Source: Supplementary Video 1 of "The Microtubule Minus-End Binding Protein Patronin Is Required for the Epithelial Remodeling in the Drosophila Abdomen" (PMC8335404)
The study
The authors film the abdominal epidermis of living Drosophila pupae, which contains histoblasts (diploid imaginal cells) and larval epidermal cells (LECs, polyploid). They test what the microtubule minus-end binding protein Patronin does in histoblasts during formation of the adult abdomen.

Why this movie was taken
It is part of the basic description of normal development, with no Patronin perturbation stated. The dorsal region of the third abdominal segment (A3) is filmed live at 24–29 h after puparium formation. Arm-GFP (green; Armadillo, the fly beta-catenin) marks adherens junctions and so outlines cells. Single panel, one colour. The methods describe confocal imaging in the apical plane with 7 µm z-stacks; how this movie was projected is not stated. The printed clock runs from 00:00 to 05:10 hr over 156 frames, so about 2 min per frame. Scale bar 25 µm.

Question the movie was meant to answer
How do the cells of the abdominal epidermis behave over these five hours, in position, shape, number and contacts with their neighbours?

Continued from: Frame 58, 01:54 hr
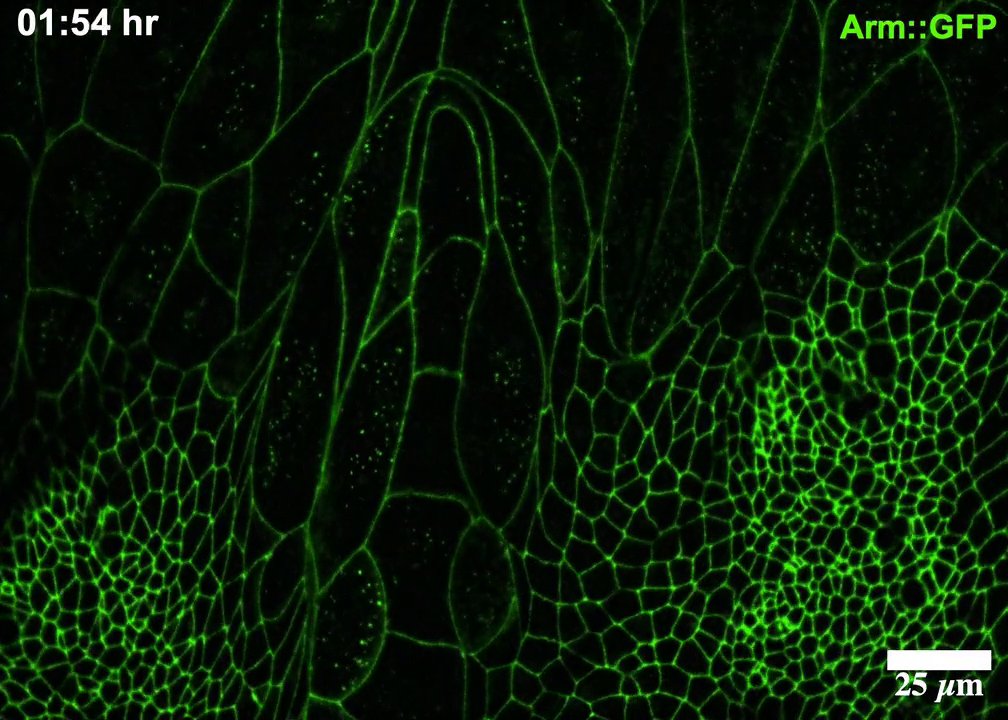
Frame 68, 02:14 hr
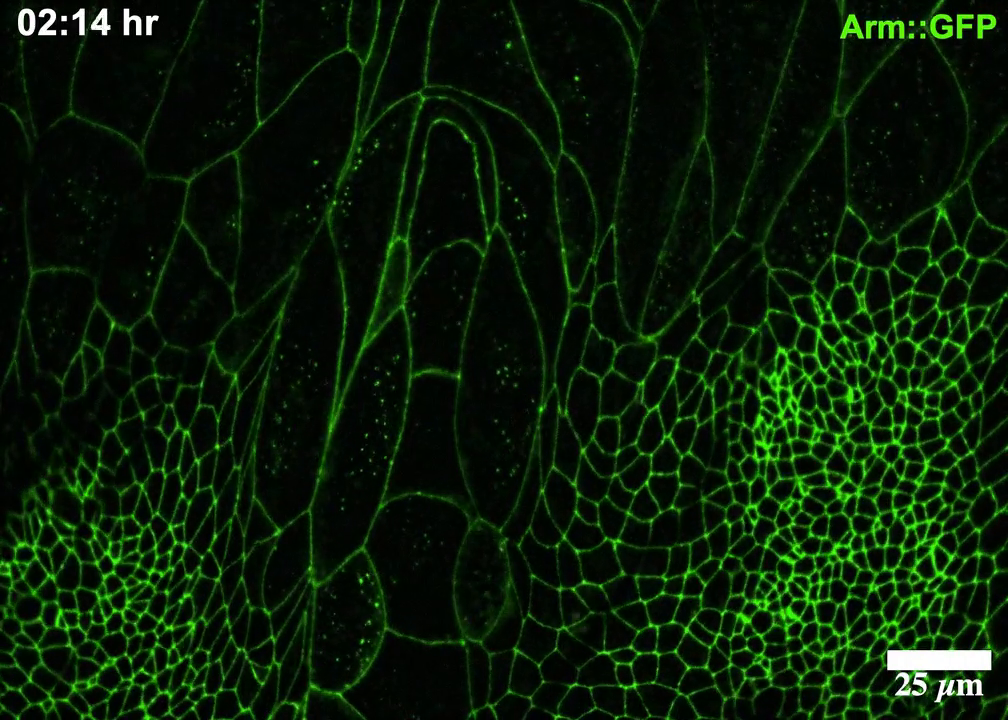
LECs ahead of the larger nest finish closing as a group of histoblasts completes mitosis. The slender LEC shuts to a point by about 02:00–02:06, leaving its neighbours joined at one four-way contact, and the punctate LEC at the far end of the front is reduced to a bright junction node by 02:14. Meanwhile four or so rounded histoblasts, in the core and toward the leading margin at 01:54, give way to smaller profiles, mostly by 02:08, and few comparable ones replace them. This suggests a local lull in division, though 20 minutes is short.

The larger nest gains about 4–5 µm, both at the LEC tip wedged into it and at its far end. LEC vertices ahead shift by a similar distance away from the nest, yet the LEC arch topping the column moves 3–6 µm the opposite way. Uniform drift cannot explain that, so LECs are probably both pushed by histoblasts and pulled by constricting neighbours; in other work they also migrate actively [PMC3314956].

In the column, the tapered LEC's tip withdraws another 7 µm and its apex narrows with diffuse Arm-GFP. The small LEC at the column's edge also loses area, from about 350 to 300 µm².

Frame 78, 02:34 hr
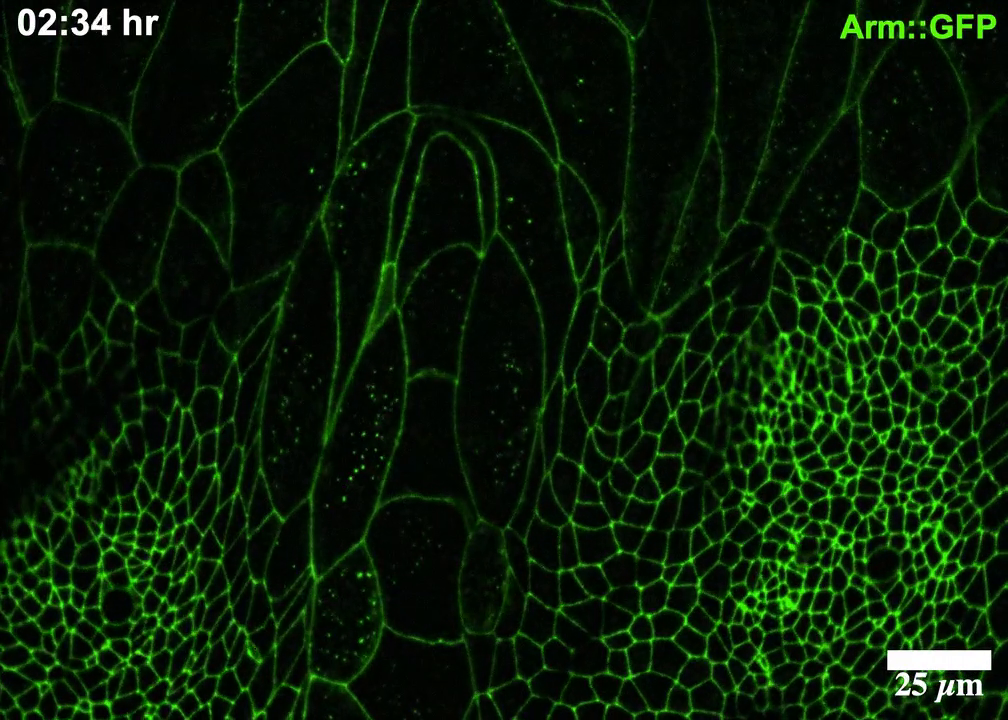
The larger nest keeps advancing along its whole visible front. Its far end gains about 4 µm, and the LEC tip wedged into it retreats about 4–5 µm. LECs nearest the midline shift sideways by up to 6 µm, while the lower column barely moves, so LECs yield unevenly, probably to histoblast pressure and to pull from their own constricting neighbours.

In the column, the tapered LEC's tip withdraws another 6–7 µm, leaving a thin, diffusely labelled wedge. Its steady pace fits sustained actomyosin contraction, but it has not left. The small LEC at the column's edge keeps constricting, from about 300 to 250 µm², with its interior label becoming more diffuse.

The lull in division was brief. From about 02:24, a core histoblast in each nest swells and rounds to 7–8 µm; both remain undivided. Near the core's flank, an already rounded cell gives way to smaller profiles by about 02:20.

Blurring returns along that flank and spreads at the smaller nest's margin, without wound-like recoil, so the surface there is probably curving out of focus.

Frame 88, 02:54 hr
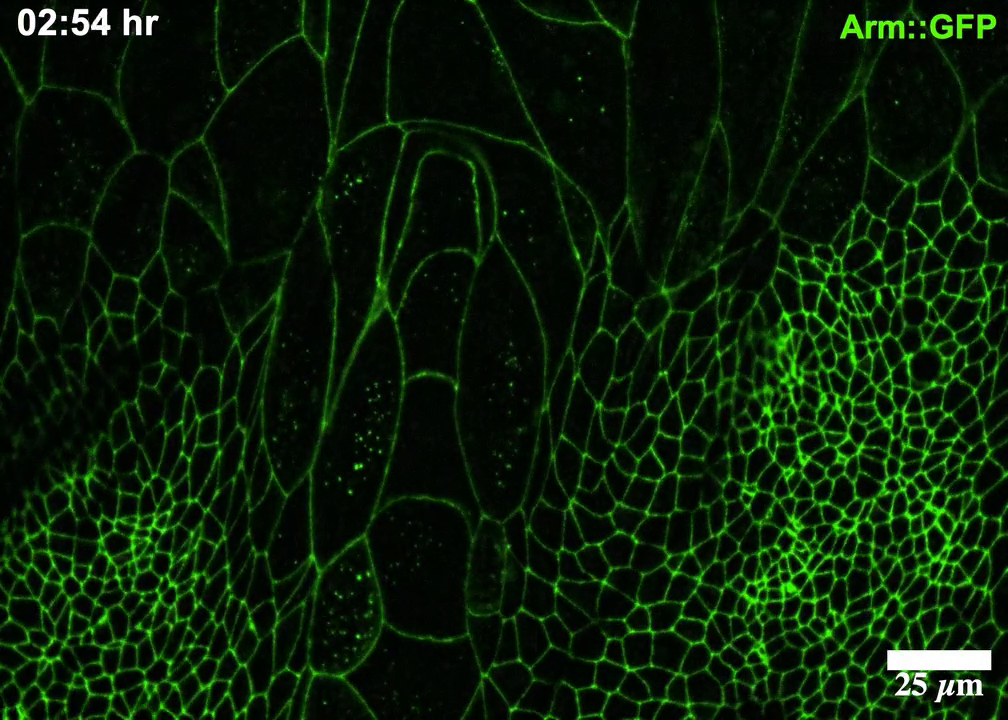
The nests keep spreading while larval cells in the column give up more surface. Histoblast margins advance on both sides: the larger nest's far end gains roughly 4–6 µm, the LEC tip wedged into it retreats about 6 µm, and the smaller nest's forward edge also gains ground as LECs ahead shift aside by up to about 5 µm.

In the column, the tapered LEC shortens by another 7 µm to a small, diffusely labelled triangle; it still has not closed. The small LEC at the column's edge loses length as well as width, about 3–4 µm and 2–3 µm, and its apex falls from about 250 to 180 µm². That is less than a third of its area two hours earlier, so its constriction is slow and sustained. The LEC arch drops 4–5 µm while the mid-column cross-junction holds still, so the upper column is compacting, probably under its own contractility.

Both core histoblasts round at 02:34 give way to smaller profiles by about 02:44, consistent with division. Toward the larger nest's leading margin, another cell rounds to about 8 µm by 02:48 and remains undivided.

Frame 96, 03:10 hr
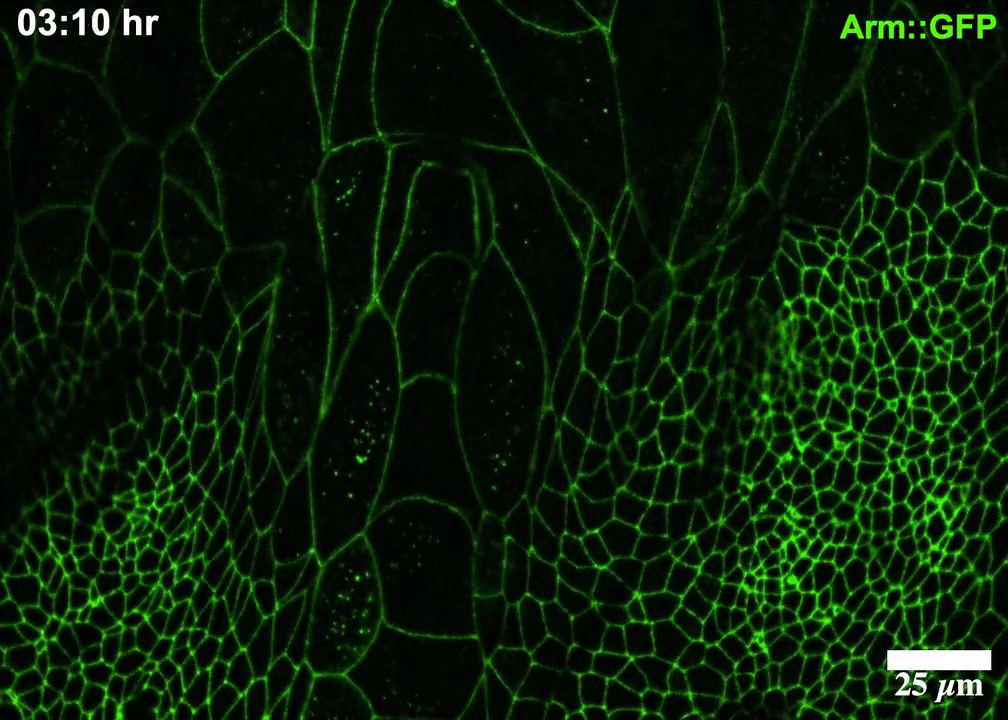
LEC removal from the column reaches another endpoint as the nests keep spreading. The tapered LEC, a small diffuse triangle at 02:54, shrinks to a sharp meeting point of its neighbours' junctions by about 03:08. Those neighbours have probably joined and sealed over it, though its basal departure is out of view. The small LEC at the column's edge shortens by another 3–4 µm and narrows by about 2 µm, so its constriction continues. The LEC arch drops about 3 µm toward a stationary mid-column cross-junction, so the upper column keeps compacting.

The larger nest's far end and the LEC tip wedged into it both shift forward by roughly 4–6 µm; LEC junctions ahead of the smaller nest move a similar distance.

The histoblast rounded near the leading margin narrows by 02:56 and gives way to smaller profiles by about 03:00, consistent with cytokinesis. The blurred bands in both nests persist between well-resolved, joined cells, favouring a groove or surface curvature over a tear.

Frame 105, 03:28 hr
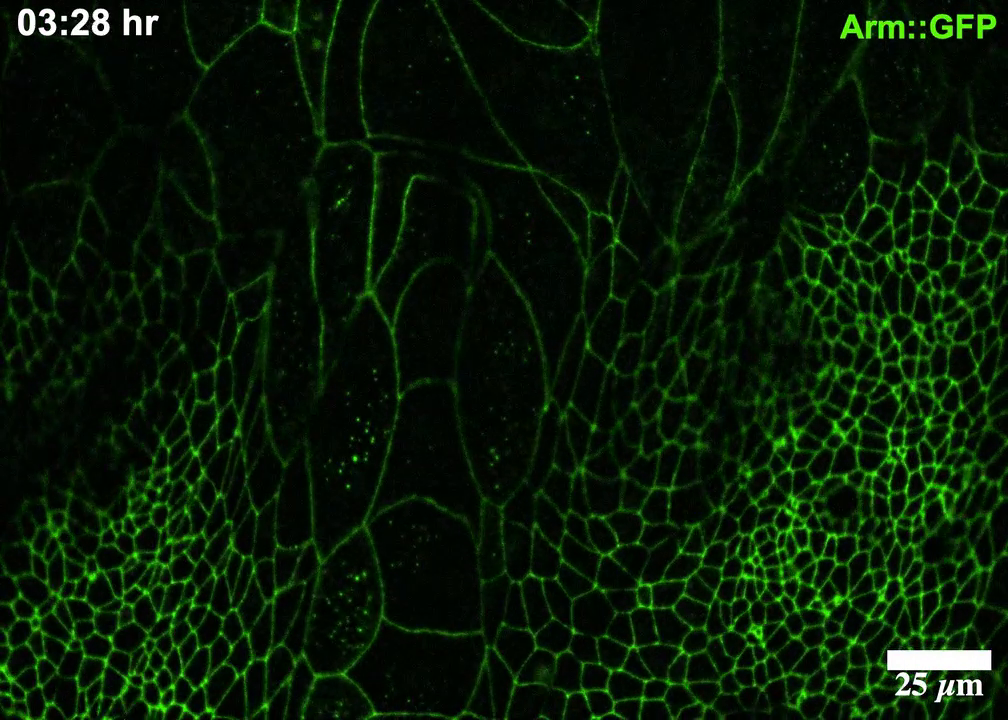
The larger nest keeps displacing larval cells. The LEC tip wedged into it retreats another 5 µm or so, and the far end of its front gains about 4 µm. LECs ahead do not move as one: those beside the smaller nest shift about 3 µm away from it, while the inner arch of the column sinks a similar distance towards a nearly stationary mid-column cross-junction, so local contraction probably adds to histoblast pressure. Along the smaller nest's flank, a long LEC withdraws its lower tip by roughly 4–5 µm, perhaps the next to constrict. The small LEC at the column's edge stops shortening but still narrows slightly, to about 6 by 20 µm and some 100 µm², so its loss has slowed.

In the larger nest's core, a histoblast swells from about 03:16 and stays round, about 8 µm across, until 03:24, as expected of mitosis; daughters are not clearly resolved by 03:28.

The blurred band on that nest's flank steadily darkens while bordering junctions stay joined, consistent with a deepening groove or local defocus rather than a tear.

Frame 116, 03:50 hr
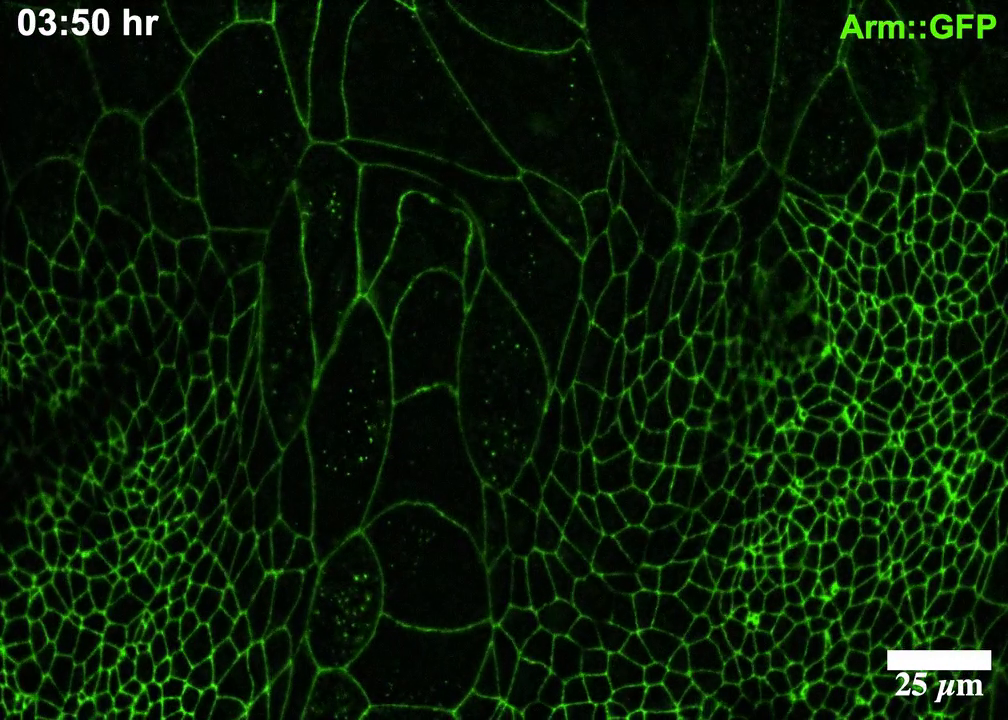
Histoblast spreading continues, and the LECs ahead keep yielding. The LEC tip wedged into the larger nest retreats about 6 µm, and LEC junctions ahead of the smaller nest shift a similar distance. In the column, the inner arch sinks about 4 µm towards the still stationary mid-column cross-junction, while its flank becomes wavy and brighter in Arm-GFP. This suggests a shortening apex with slack or condensing junctions, although sharper focus adds brightness. The long LEC along the smaller nest's flank withdraws its lower tip another 3–4 µm, strengthening the case that it is constricting. No LEC clearly completes its exit.

The core histoblast left unresolved at 03:28 gives way to smaller profiles by about 03:36. A second, rounded to about 8 µm at 03:36, elongates by 03:40 and then does the same, consistent with asynchronous cytokinesis.

Most of the larger nest's blurred band resolves into joined cells within four minutes, so its darkening was largely defocus rather than a deepening groove; a compact dim patch remains, probably a local dip.

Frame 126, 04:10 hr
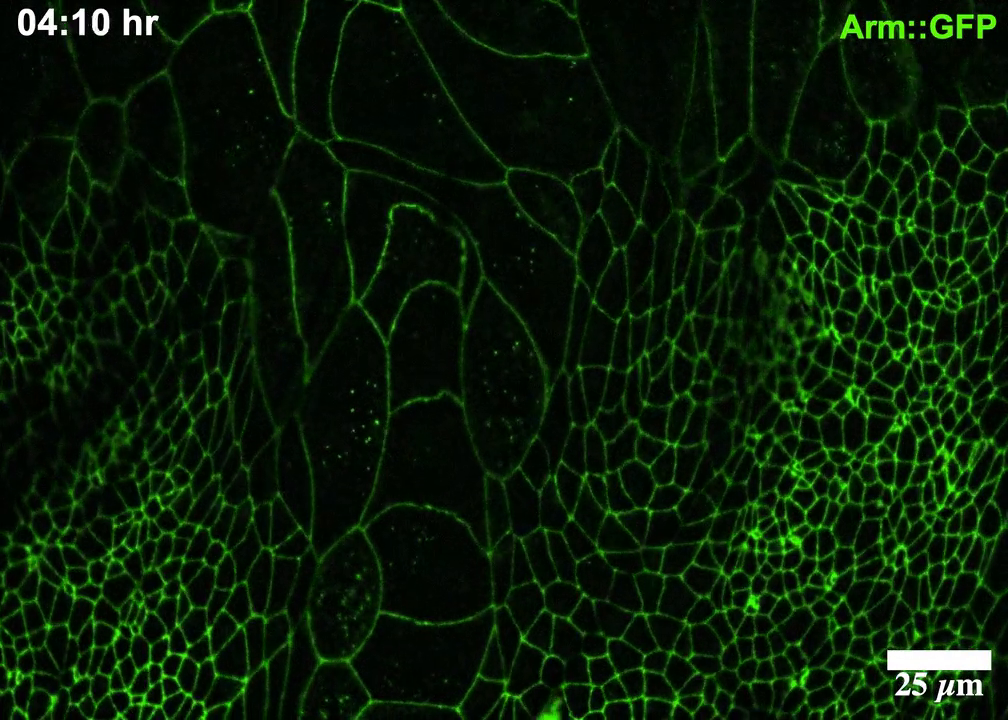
The nests keep encroaching on larval territory as more front LECs constrict. In the notch between the smaller nest and the column, a wedge-shaped LEC shrinks from about 14 by 12 µm to a diffusely labelled triangle near 12 by 7 µm, while histoblasts crowd its lower side. LEC junctions ahead of the smaller nest move off by about 5–6 µm, and LEC corners ahead of the larger nest shift roughly 3–5 µm.

In the column, the inner arch and the junction below it both sink about 3 µm, so the cell between them barely shortens. The compaction now falls mainly on the next LEC down, whose lower cross-junction moves about 2 µm. The punctate LEC on the larger nest's side draws up its rounded lower end by 2–3 µm, perhaps beginning to constrict.

The larger nest's compact dim patch fills with small, blurred profiles from about 04:04, which fits a shallowing dip or a rounded histoblast dividing below focus. Deeper in that core, Arm-GFP has been condensing around several tiny apices since about 03:30. They hold the same positions among their neighbours, which favours constricting or specialised cells over newborn daughters.

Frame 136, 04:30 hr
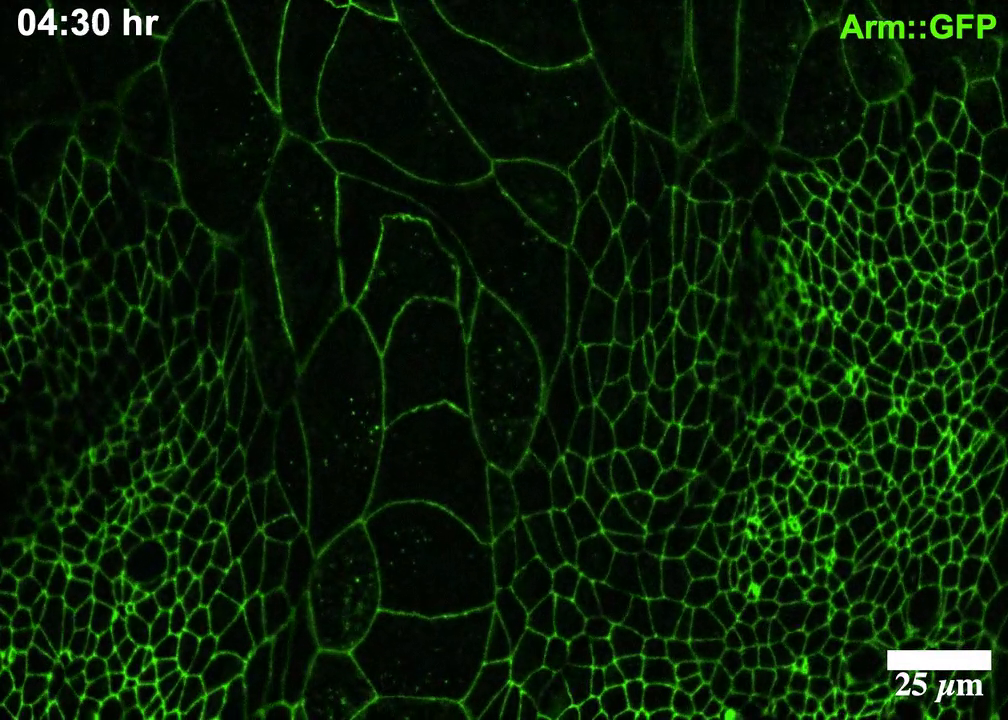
Another LEC closes at the smaller nest's front while compaction of the column shifts along its length. The LEC in the notch between that nest and the column collapses from a small triangle to a diffuse Arm-GFP streak by 04:30, with histoblasts now lining its place. Ahead of the same nest, a dome-shaped LEC shrinks from about 13 by 21 to 11 by 14 µm. LEC junctions ahead of the larger nest move about 4–5 µm.

In the column, the inner arch sinks roughly 3 µm, the junction below it 3–4 µm and the next about 2 µm, towards a lower curved cross-junction that stays nearly still. The cross-junction below that one rises by about 2 µm, so the column shortens from both ends, through its own contractility, pressure from outside or both. The punctate LEC beside the larger nest narrows by about 3 µm, probably through slow apical constriction.

In the smaller nest, a histoblast swells from about 04:20 to roughly 9 µm and stays round and undivided, as expected of mitosis.

In the larger nest's core, tiny apices rich in Arm-GFP persist throughout, which suggests sustained constriction or specialised cells. The dim patch still holds several blurred small cells, favouring a local dip over a single division.

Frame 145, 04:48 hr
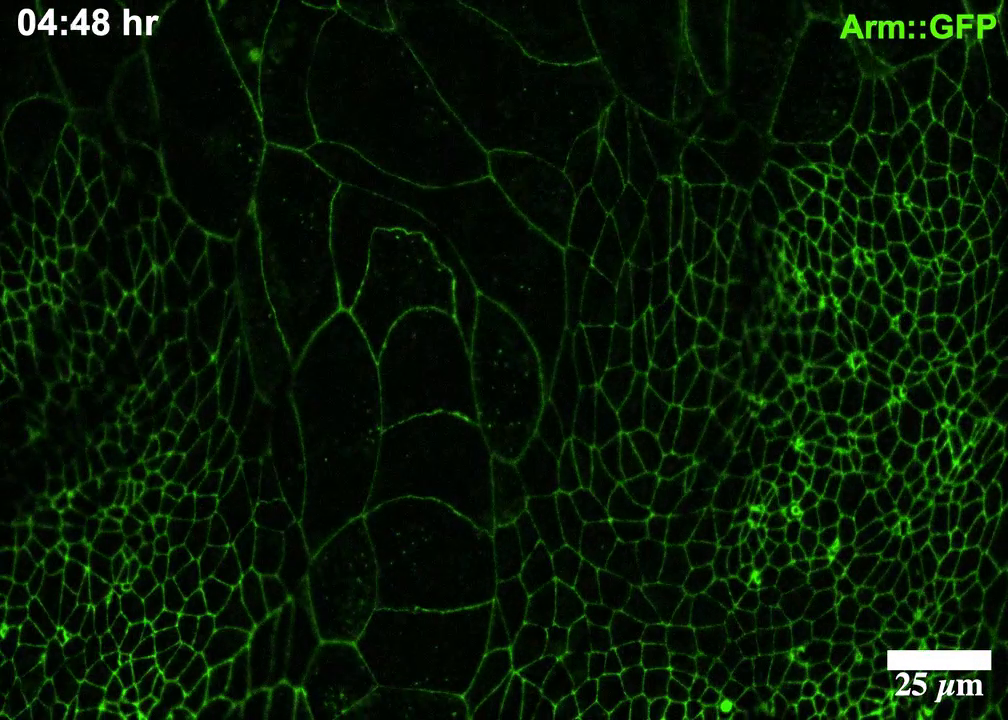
LEC loss at the fronts is the main event. Ahead of the larger nest, a large oval LEC still about 15 µm wide at 04:34 narrows to 8 µm by 04:42 and is a diffuse triangle by 04:46–04:48. The histoblasts touching it stretch into parallel spokes that converge on its remnant, as in a rosette around an extruding cell. Ahead of the smaller nest, the dome-shaped LEC is down to about 8 µm. In the notch beside the column, the collapsed LEC is now a single thick junction. Apical constriction by actomyosin probably drives all three; basal exit is out of view.

In the column, the inner arch and the junction below it sink about 2.5–3 µm. The next cross-junction drops 1–2 µm while the lower curved one holds nearly still, and the one below rises about 1 µm, so compaction comes from both ends. The punctate LEC beside the larger nest draws its ends together by about 4 µm with little narrowing, which favours contraction over simple transport.

The smaller nest's rounded histoblast gives way to smaller profiles by about 04:40, consistent with division. In the larger nest's core, the tiny Arm-GFP-rich apices keep their positions among spoke-like neighbours, one now a ring about 2 µm across, perhaps sensory precursors or slowly constricting cells.

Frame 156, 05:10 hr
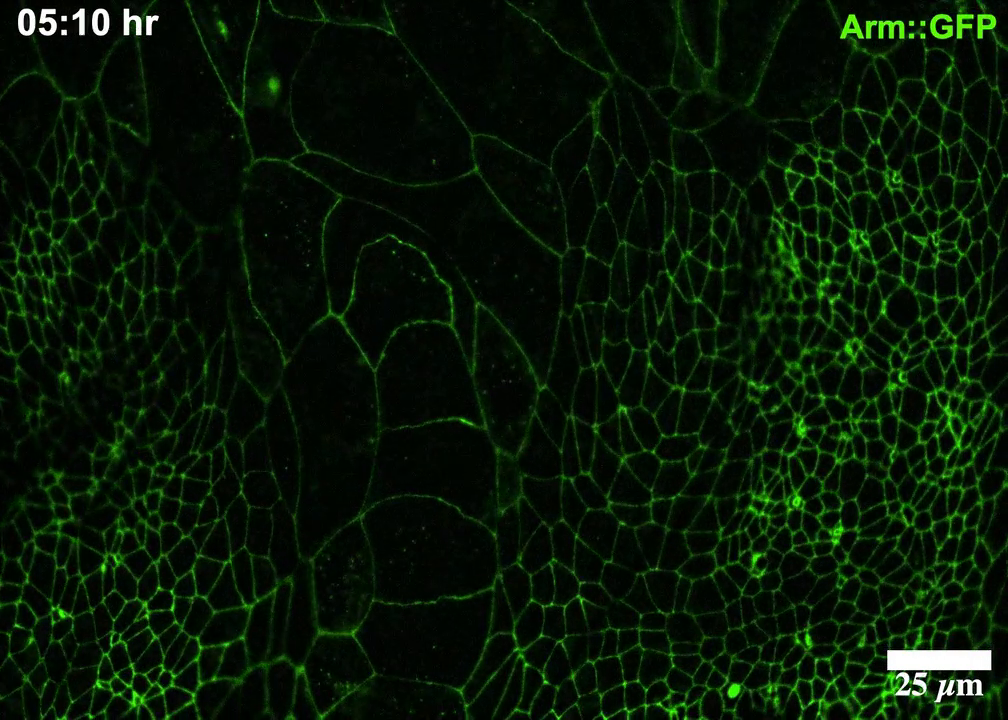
Front LECs finish closing as the nests keep moving. The remnant ahead of the larger nest shrinks to a junction by about 05:04, and elongated histoblasts meet where it was. Ahead of the smaller nest, the dome-shaped LEC, a diffuse patch at 04:48, closes to a point, so histoblasts reach LECs that stood a row farther away.

The punctate LEC beside the larger nest is also giving up surface. Its rounded flank flattens into a straighter, angular edge, with histoblast junctions meeting at its corner, and its lower half narrows by 2–3 µm. After the end-to-end shortening noted at 04:48, this points to apical constriction. It remains in the sheet, as does its counterpart across the column.

LEC corners ahead of both nests shift about 5 µm. The column's second cross-junction drops 3–4 µm and the next about 2 µm, the lower curved one stays still and the one below rises about 3 µm, so compaction continues from both ends.

In the larger nest's core, a histoblast rounds to about 8 µm by 05:00 and is still undivided. The tiny Arm-GFP-rich apices persist. Filming ends with LECs still separating the nests and junctions joined wherever resolved: replacement is cell by cell, and unfinished.

